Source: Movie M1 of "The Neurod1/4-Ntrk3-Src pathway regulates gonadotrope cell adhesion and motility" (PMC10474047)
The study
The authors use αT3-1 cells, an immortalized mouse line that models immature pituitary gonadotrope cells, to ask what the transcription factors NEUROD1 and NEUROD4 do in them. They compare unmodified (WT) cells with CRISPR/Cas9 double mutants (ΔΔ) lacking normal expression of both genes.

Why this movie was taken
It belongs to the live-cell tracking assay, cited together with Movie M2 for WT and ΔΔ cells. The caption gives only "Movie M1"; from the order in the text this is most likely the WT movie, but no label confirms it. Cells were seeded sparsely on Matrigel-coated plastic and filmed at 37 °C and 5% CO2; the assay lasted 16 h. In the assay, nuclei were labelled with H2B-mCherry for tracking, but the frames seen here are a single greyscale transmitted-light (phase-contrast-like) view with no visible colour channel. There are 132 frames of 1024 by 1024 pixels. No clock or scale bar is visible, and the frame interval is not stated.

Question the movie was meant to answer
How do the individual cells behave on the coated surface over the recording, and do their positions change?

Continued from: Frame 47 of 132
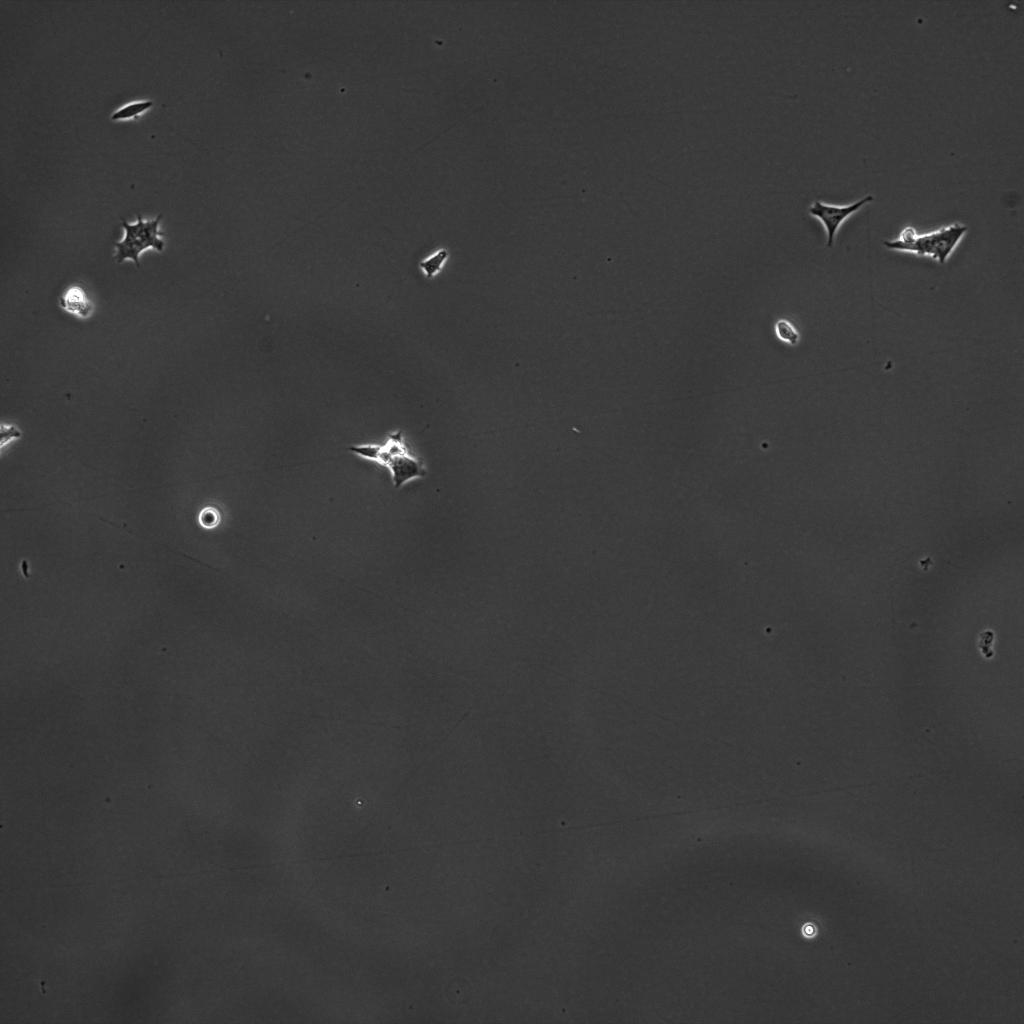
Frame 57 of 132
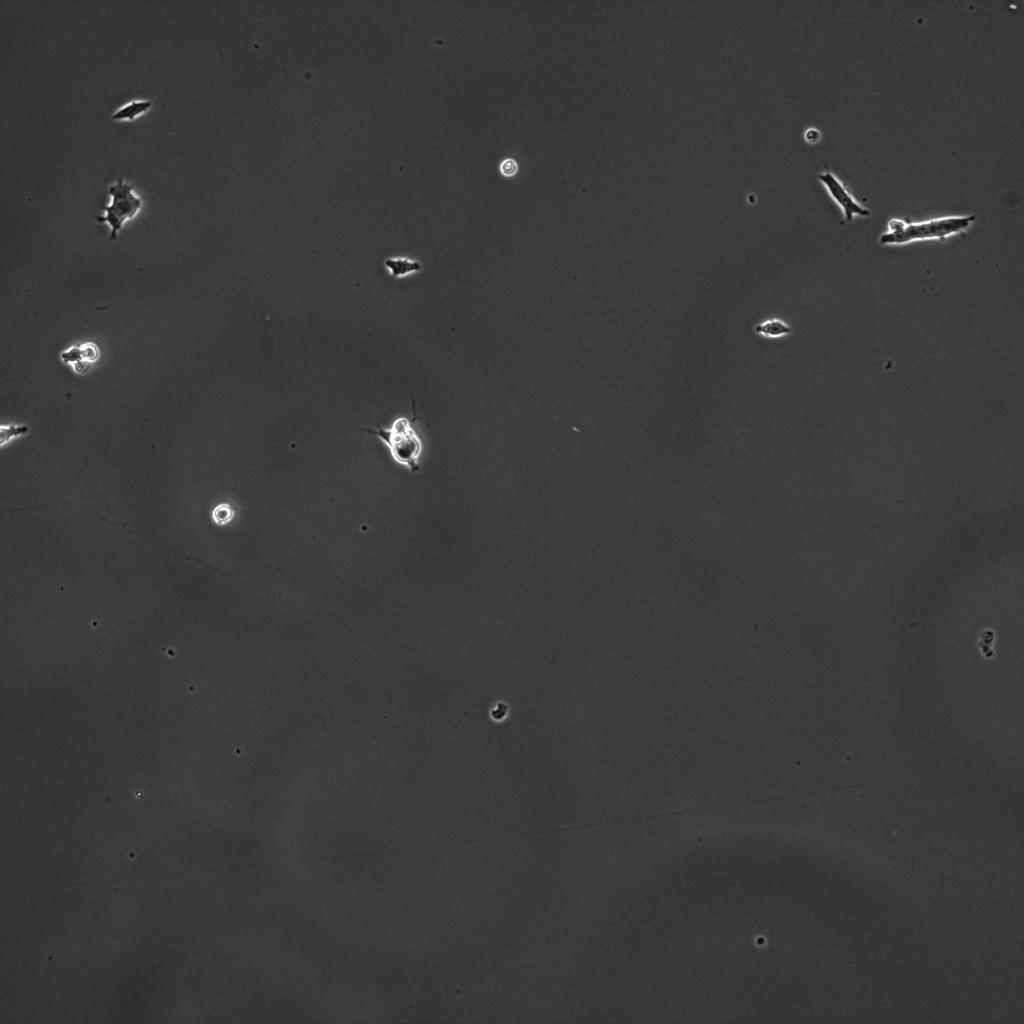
At least one cell starts to divide, and probably two, but whether cells are added is unclear. The sphere beside the aggregate stays round through frame 52, then appears as two touching spheres at frames 53 and 54. Each lobe has roughly 60% of the parent's outline area, as expected if one cell's volume is split in two. This supports mitotic rounding followed by furrowing, which I left open. By frames 55 and 56 the cleft smooths into one oval outline, and by frame 57 there is a single round body nearly as large as the parent. No partner is seen leaving, so the furrow may have regressed, or the daughters may overlap. Unlike the earlier doublet, it stays nearly in place, so some grip persists.

In the aggregate, a spread member rounds by frame 49 and looks two-lobed at frame 55, probably another division, though crowding obscures it. By contrast, the small cell on the right rounds at frame 50 and re-elongates undivided.

Interphase cells keep reassigning polarity: the star-shaped cell withdraws and regrows corners while moving less than a body length, and the three-cornered cell becomes a spindle. Its neighbour narrows into a long rod, still carrying its round passenger. The refractile group reverses, moving down with the drift, so my crawling interpretation is weakened.

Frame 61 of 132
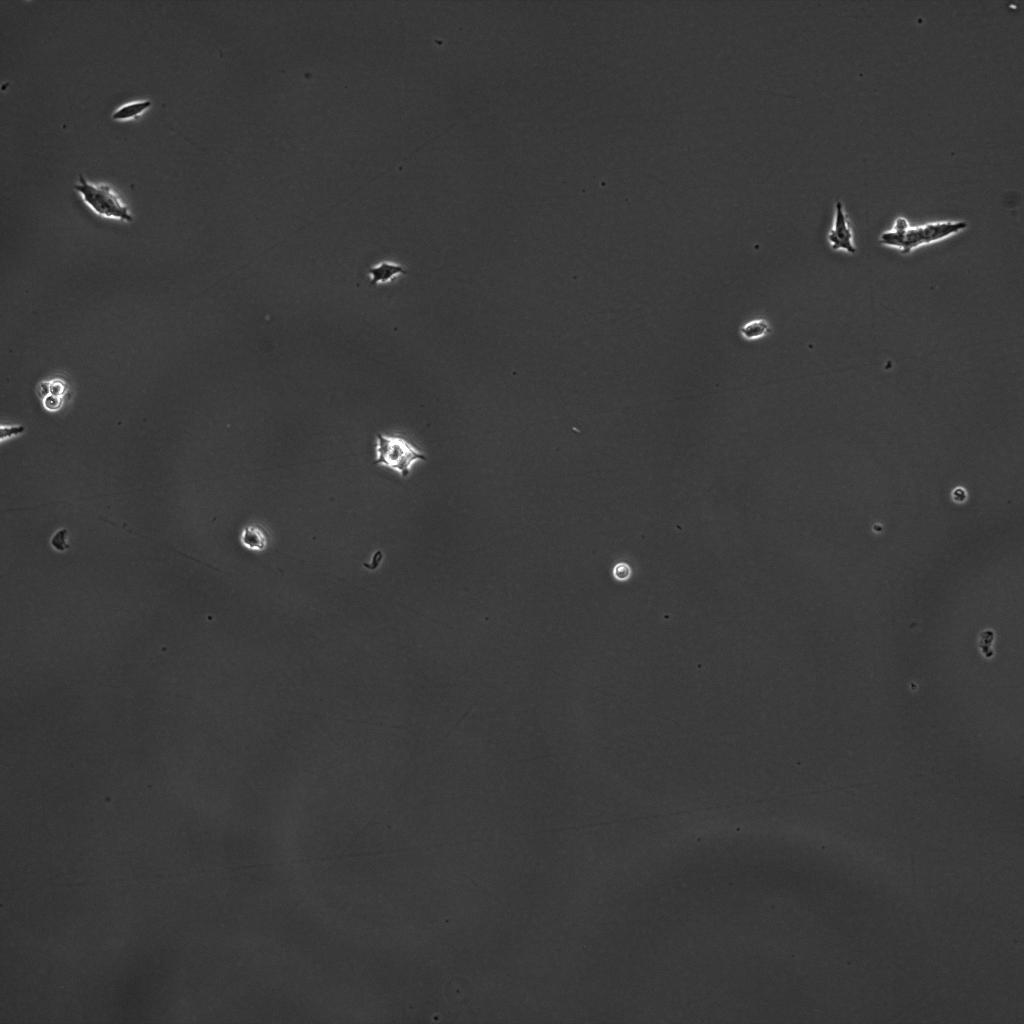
The cell beside the aggregate regains its grip as one cell. Its sphere extends thin processes at frame 58, becomes triangular and then four-cornered by frame 60, and compacts again at frame 61, so new adhesions form but do not yet hold. Only one body re-spreads, it is not noticeably smaller than before rounding, and no sister is seen nearby. That argues against a lost daughter and makes failed cytokinesis the likeliest reading: the furrow closed in, then regressed, which would leave two nuclei in one cell. In fibroblasts, abscission normally needs integrin adhesion, and some poorly attached cells lose the furrow and become binucleate (PMC6702736). Nuclei are not visible here, so a hidden sister or a temporary two-lobed shape remains possible.

The aggregate also re-spreads, from a smooth dome into a many-cornered base that still carries a bright round member. The star-shaped cell loses corners until one axis dominates, becoming a spindle. On the right, the rod-like cell draws in its long tail behind a broad front, advancing less than a body length.

Free round bodies keep drifting steadily down and rightward; one passes the right-hand cell without being captured. The refractile group moves far more slowly and leftward, so it probably retains grip, and some crawling is plausible again.

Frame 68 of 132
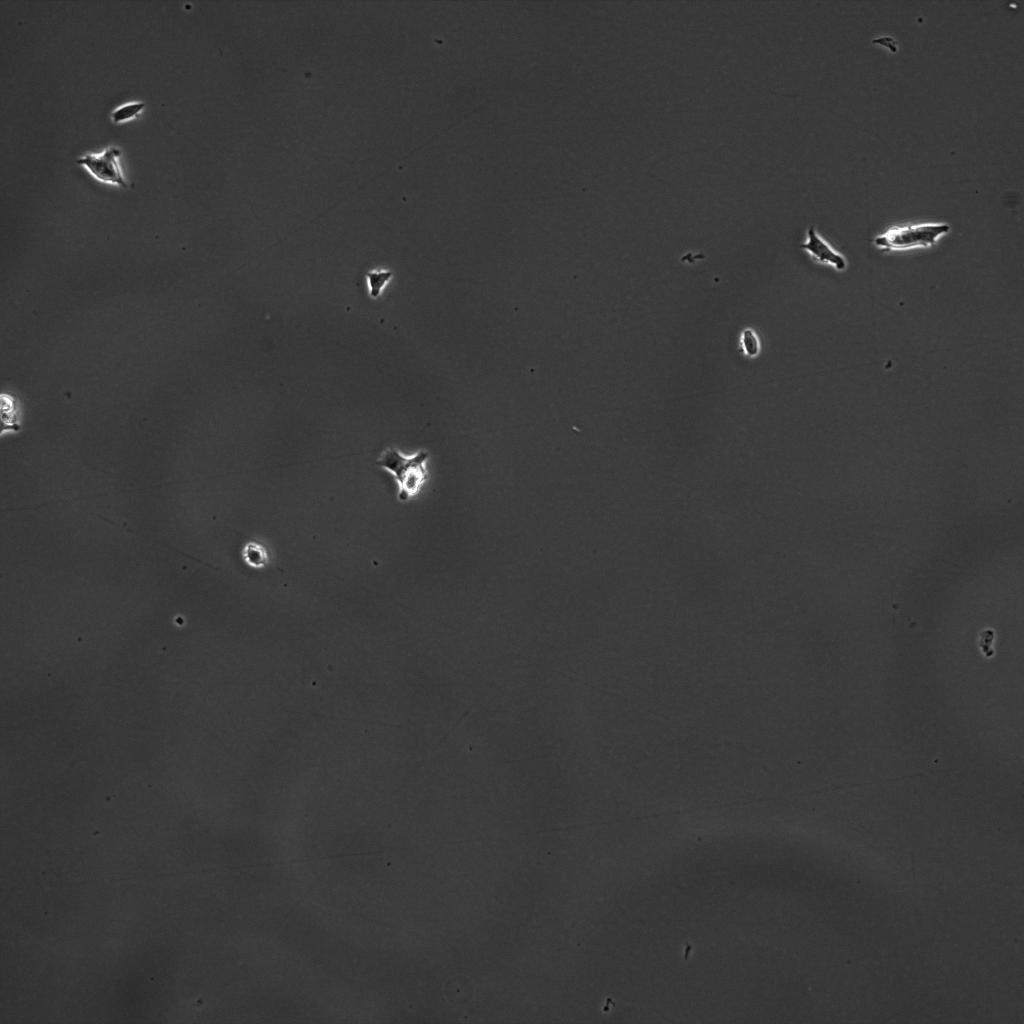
The refractile group makes contact with the cell at the left edge, joining it by frame 65 and staying on it as both pass partly out of view. It moves slowly leftward while free round bodies run down and out of the field many times faster, so drift alone cannot explain its path. Traction by a gripping member, or a pull from the edge cell, is more likely, and cell-cell adhesion probably keeps them together.

The star-derived spindle polarises without following its own axis. From frame 63 it has a broad, ragged front on one side and a thin tail on the other, and the tail shortens by frame 68. Yet the body shifts sideways to that axis, about half its length toward the small static spindle and against the drift. The displacement is therefore probably active, but it comes from uneven grip along the cell's flanks or from front and tail pulling against each other, not from simple advance of the front.

Elsewhere, cells mostly reorient. The triangular cell on the right becomes an oblique rod, and its neighbour shortens as its round passenger loses its distinct outline, perhaps flattening. The aggregate settles on three corners, its bright member shifting to one edge. The cell beside it tapers and re-rounds repeatedly, still without stable grip.

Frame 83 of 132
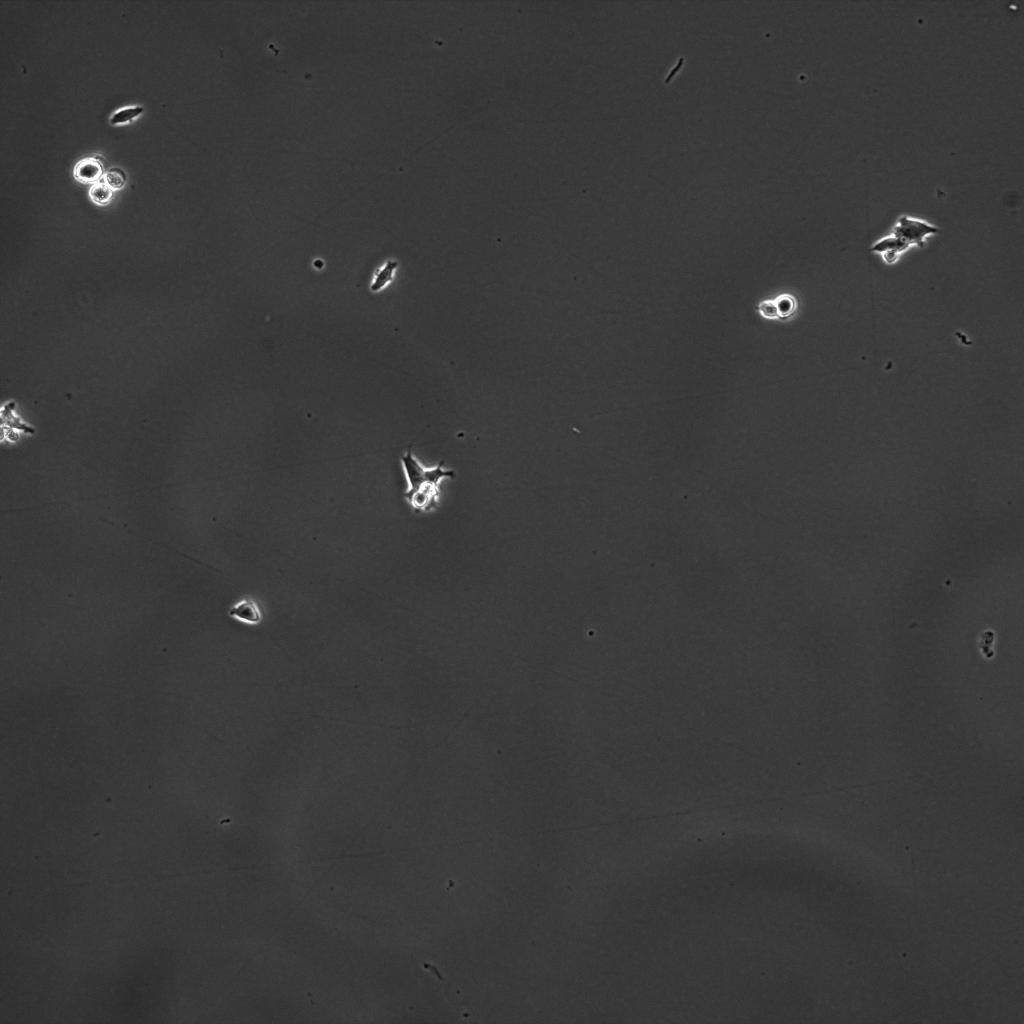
Loss of spread now turns anchored cells into aggregate members. The star-derived cell just below the static small spindle rounds within one frame and is peanut-shaped at frames 70 and 71. The other division candidates stayed spherical for several frames first, so division is doubtful here. Two granular round bodies arrive together beside the spindle at frame 71 and are pressed against the peanut-shaped cell by frame 72. Its cleft is gone by frame 79, it elongates as a single body by frame 81, and by frame 83 it is round again beside the two granular bodies. Passive delivery followed by cell-cell adhesion is likely.

The triangular cell on the right loses its grip after genuine travel. It repolarises and crawls nearly two cell lengths against the drift by frame 78, then rounds by frame 81. At frame 82 the sphere is in transit, moving with the drift, and by frame 83 it touches the oval cell below. This is capture of a detached cell, not division of the oval cell.

The cell beside the aggregate finally regains grip, becoming a spindle by frame 73 and moving about one and a half lengths before shortening. The aggregate extends long arms while round members still ride at its base. The rod's round passenger is distinct again, weakening my flattening idea.

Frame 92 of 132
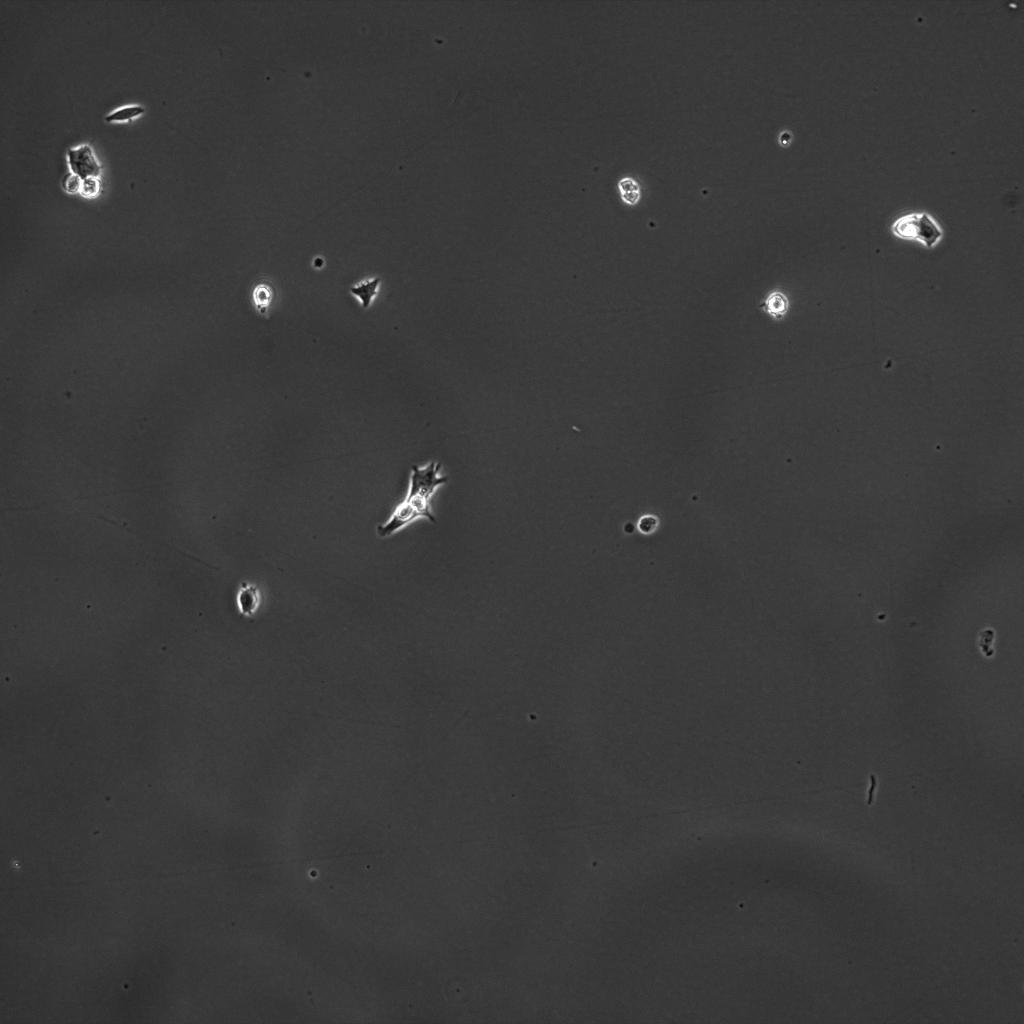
Rounding again proves reversible, and re-anchored cells now pull on the clusters they belong to. In the three-sphere cluster, the star-derived cell flattens from frame 86 and by frame 92 is broad and cornered, carrying the two granular round partners. New matrix adhesions probably form while cell-cell adhesion holds. The aggregate redirects its arms, pushing a long process opposite its older front, so its members probably pull apart, with little net travel. The cell beside it stretches into a long spindle, rounds by frame 89 without dividing, and begins to regain shape almost in place.

The small spindle above the aggregate moves actively but slowly: its lower end broadens into a front, and it gains roughly half its length before shortening into a triangle. The left-edge group continues outward and leaves view.

The right-hand pair resolves to one round outline by frame 87. No partner is seen leaving, so one cell probably sits on the other. New round bodies drift down far faster than any spread cell moves. One of them, two-lobed at frames 90 and 91, slows sharply at frame 92 beside the small spindle, so a drifting cell may be catching on the matrix.

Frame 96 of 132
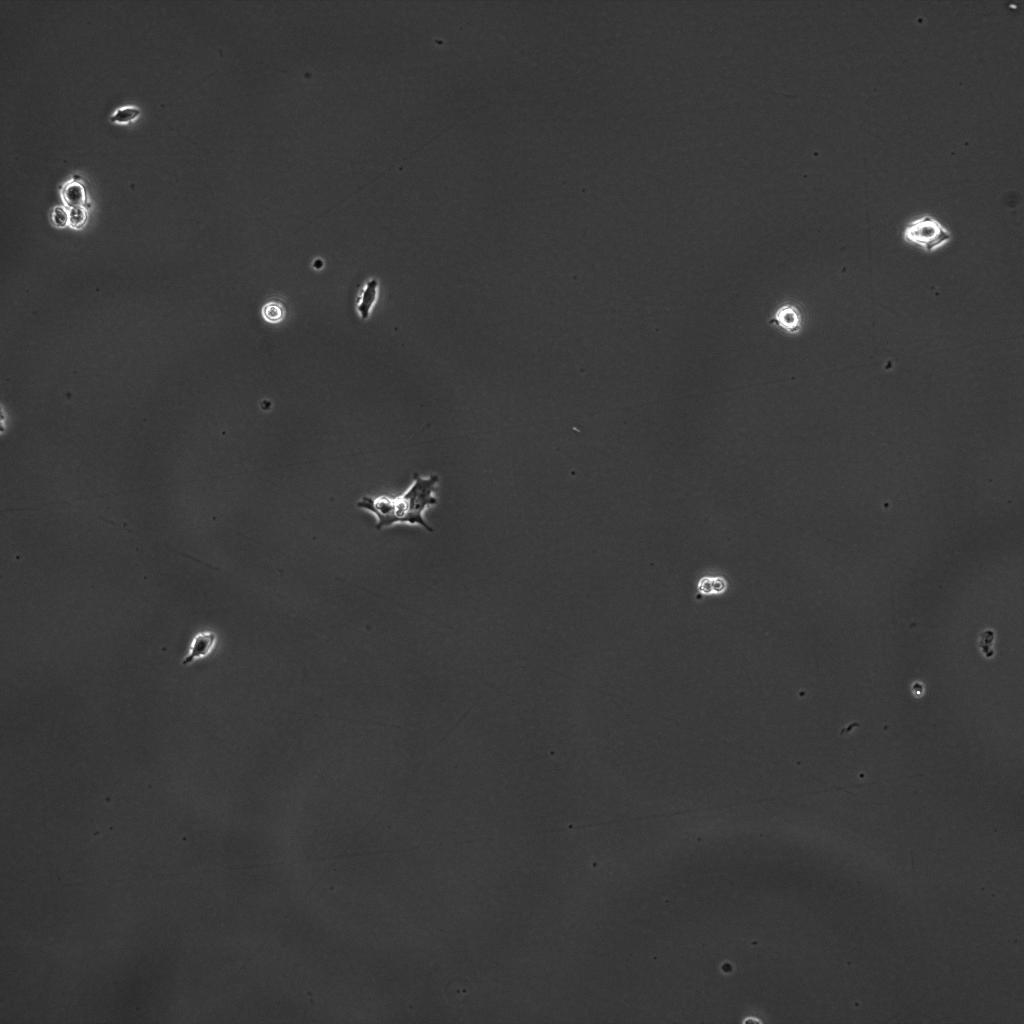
Re-spreading now converts directly into travel in the cell beside the aggregate. It elongates at frame 93, broadens into a triangle, then stretches obliquely and shortens by frame 96 with a tapered process still extended, moving about one and a half body lengths. Its path runs leftward of the drift and far slower than the free bodies, so adhesion turnover and contractility probably drive it.

The three-member cluster shows the reverse: its flattened member narrows, then rounds abruptly by frame 96 as the whole group slips about one cell diameter along with its partners. Lost matrix grip with retained cell-cell adhesion fits, and flow may add to the shift. The aggregate swings its long arm and regains corners with little net gain, its two round members still riding.

A two-lobed pair tumbles down past the anchored cells, staying joined: passive transport of late daughters or of adherent cells. The right-hand cell's bright passenger ends up over its middle, so the carrier may be creeping beneath it.

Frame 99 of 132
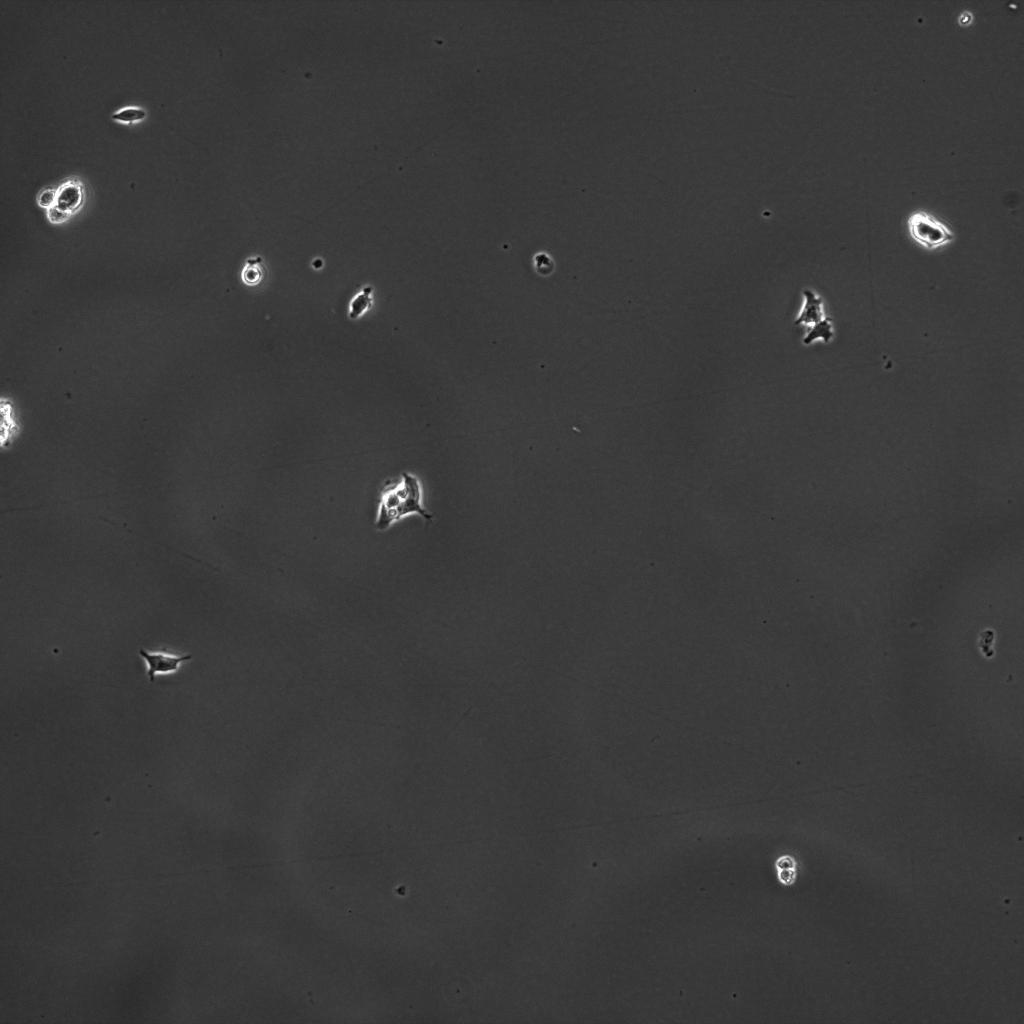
Two cells re-anchor where a single round outline stood. The right-hand sphere sprouts corners on all sides at frame 97, shifts a little, and by frame 99 is two spread bodies joined at a narrow waist. Each probably grips the matrix while their contact holds. The simplest history is that the cell captured by frame 83 lay stacked on its neighbour and has now come down beside it, so no division is needed, although a temporary merging of the two cannot be excluded.

The small round cell left of the anchored spindle, which drifted in and stopped at frame 92, shows that rounded cells can also crawl. It pushes out a small process, lengthens toward it and re-rounds, moving nearly two diameters against the drift. It has therefore gained real matrix grip. The cell beside the aggregate keeps travelling leftward, about one body length, then grows several corners that may stall it. The joined round pair meanwhile falls several times faster, as passive transport predicts.

The aggregate draws in its long arms, probably by contraction, and the three-member cluster pivots as its partners swing round the largest cell. The left-edge group re-enters view, so its outward movement reversed.

